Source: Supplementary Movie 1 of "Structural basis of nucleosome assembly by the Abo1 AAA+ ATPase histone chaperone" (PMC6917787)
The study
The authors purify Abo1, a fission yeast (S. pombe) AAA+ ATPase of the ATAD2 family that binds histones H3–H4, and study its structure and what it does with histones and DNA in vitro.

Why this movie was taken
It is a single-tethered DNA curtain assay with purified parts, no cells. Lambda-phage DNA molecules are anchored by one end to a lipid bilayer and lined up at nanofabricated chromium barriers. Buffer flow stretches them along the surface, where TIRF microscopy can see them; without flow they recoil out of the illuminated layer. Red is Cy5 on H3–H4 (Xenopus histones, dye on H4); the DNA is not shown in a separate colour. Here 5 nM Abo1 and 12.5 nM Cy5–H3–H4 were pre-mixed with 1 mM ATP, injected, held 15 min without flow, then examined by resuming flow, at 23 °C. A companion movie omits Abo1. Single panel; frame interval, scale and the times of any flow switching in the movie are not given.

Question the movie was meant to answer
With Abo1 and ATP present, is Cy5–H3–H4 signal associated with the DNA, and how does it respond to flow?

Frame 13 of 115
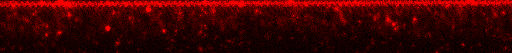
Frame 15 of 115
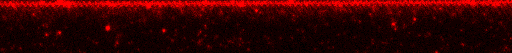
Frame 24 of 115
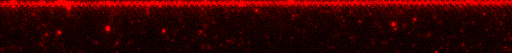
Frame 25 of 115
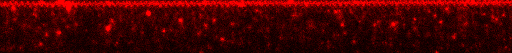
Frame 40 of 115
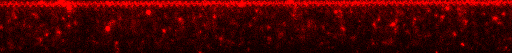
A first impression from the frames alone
A histone cluster is captured at the barrier after one slack period, held through two extensions, then freed and returned to nearly its original distance. Frames: the cluster stands off the barrier at frames 1–13 and recoils at 13–15. It is then a wedge at the barrier through both following extensions (24–43 and 56–71). At frame 84 it is drawn out as a streak, and at 85 it stands compact at about its original distance. A neighbouring punctum slightly farther out keeps its place when the cluster is freed, so it is probably on another DNA. Inference: H3–H4 on slack DNA can make a reversible adhesion (to the barrier, the bilayer edge, another DNA or its own tether region) that survives moderate drag and breaks without the cluster shifting along its DNA. The notes explain this only as a snag. Return to the old distance argues for a strong cluster–DNA bond and a weaker, separate bond at the barrier.

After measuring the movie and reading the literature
A histone cluster snags, then springs back
One bright histone cluster on flow-stretched DNA was held close to the anchored end through two flow-on periods and then returned to within about two pixels of where it started, perhaps because its DNA had folded or snagged while slack; the cause was not tested.

The histones ride on DNA molecules fixed at one end. With flow they fan out from a barrier; without it they spring back. The cause of the event below is untested: the DNA is not imaged during it, and there is no bare-DNA or force control.

What is seen is one complete case. Of 22 bright mobile clusters, two are unmatched between the first two flow periods; one moved sideways and one is the reader's cluster. It stands at y=16-19 in frames 1-12. In the next two flow periods a saturated wedge at the barrier replaces it. At frame 84 it is a streak, probably motion blur, and from 85 a compact spot at y about 19.5. It is probably the same object: the wedge shares its lateral position to about 0.2 pixel, the summed signal stays within about 7%, and the wedge vanishes when the cluster returns. Control spots move by no more than 1 pixel.

Some results weaken the account. In a blind test of every column, the release stands out (8.2) but the capture (3.4) does not exceed chance hits during constant flow (up to 4.2). The neighbour that the reader used as a fixed mark was not there at first: a spot at y=11-12 disappears and one at y=25-26 appears in the same slack period. Either two adjacent objects changed together in opposite directions, or identities are confused.

The wedge retreats and reappears with each flow change, so the cluster is on a short, compliant leash rather than glued to metal. A second object crept outward in steady flow during frames 34-41, as a slipping fold would. I therefore favour a fold or snag of slack DNA (about 40%) over surface sticking (22%), histone-made adhesion (20%) and a different object (10%). The return shows that the cluster kept its place on its DNA; it does not rank bond strengths.

No other movie repeats the whole event (0 of 3). Movie 4 has one unreleased capture candidate at the level of the chance hits; Movie 3 none; Movie 2, without Abo1, one ambiguous column. Nothing ties the event to Abo1.

The paper uses flow switching only to separate DNA-bound from surface signal; its curtain figures (2, 7, Supplementary 2 and 3) show no such event, and the authors reported no DNA shortening. Low-force release of micrometre loops is known for nucleosome arrays (PMC9481575). This is a real, mostly ordinary single event.

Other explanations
Probabilities are exclusive and add to 100 with the 40% above.
1. Histone-made adhesion of A to its own tether DNA or a neighbouring DNA, 20%. For: A and B lie 3-4 px apart and change state in the same slack period; a referee notes histones aggregate readily on DNA. Against: no brightness series, no no-histone control; the A/B coincidence is a single case.
2. Sticking to chromium or a bilayer-edge defect, 22%. For: surface effects persist in curtains. Against a rigid bond at the cluster: the wedge moves with flow; sticking of the DNA elsewhere is not excluded.
3. Different objects: A left and another arrived, 10%. Against: same x to about 0.2 px, summed signal within about 7%, wedge gone when A returns. For: the A/B role swap and similar peak brightness.
4. The lipid anchor moved upstream, was held at a defect, then returned, 5%. Against: same x line throughout. Not directly testable.
5. Acquisition artefact, 3%. Against: controls within 1 px, no frozen frames. The frame-84 streak is probably motion blur, not a stretched fibre.

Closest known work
PMC9481575 (opened at passages), nearest: nucleosome arrays on lambda and human DNA rupture in steps up to several micrometres below 10 pN, assigned to loops released when distant nucleosome clusters part, with surface sticking checked by sideways bead motion. Same: large low-force release of a folded stretch. Different: full octamers, controlled force, no barrier. Left as new: one visible H3-H4 cluster that was extended, then held near a curtain barrier, then returned to its place (n=1), without proof that histones made the contact.
PMC7335352 (opened at passages): condensin compacts DNA in single-tethered curtains and takes nucleosomes into loops; motor-driven.
PMC12175710 (opened at passages): curtain review covering Abo1; warns of surface effects.
PMC4132745 (abstract only): HMO1 bridges and loops DNA.
Searches 24-26, 28-31, 35 and 37 returned no paper describing this event.

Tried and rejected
Drift, defocus, repeated frames: rejected. Wedge persisting after release: rejected. A and B on one simply extended DNA: rejected for the held state (B at y 22-26 while A is at 15 or less, yet 4 px apart later); a complex loop is not excluded. Rigid attachment of the cluster: rejected. Widespread capture: not supported; unmatched bright peaks were 2 of 22, 0 of 30 and 2 of 26 at the three flow cycles, each pair including one A event and one other. That matching ignores objects that merge, so it can undercount. Blind column test: no further event in this movie clearly above the chance hits except x=10, which is the second object already described. Release force and times: not derivable, no frame interval given.

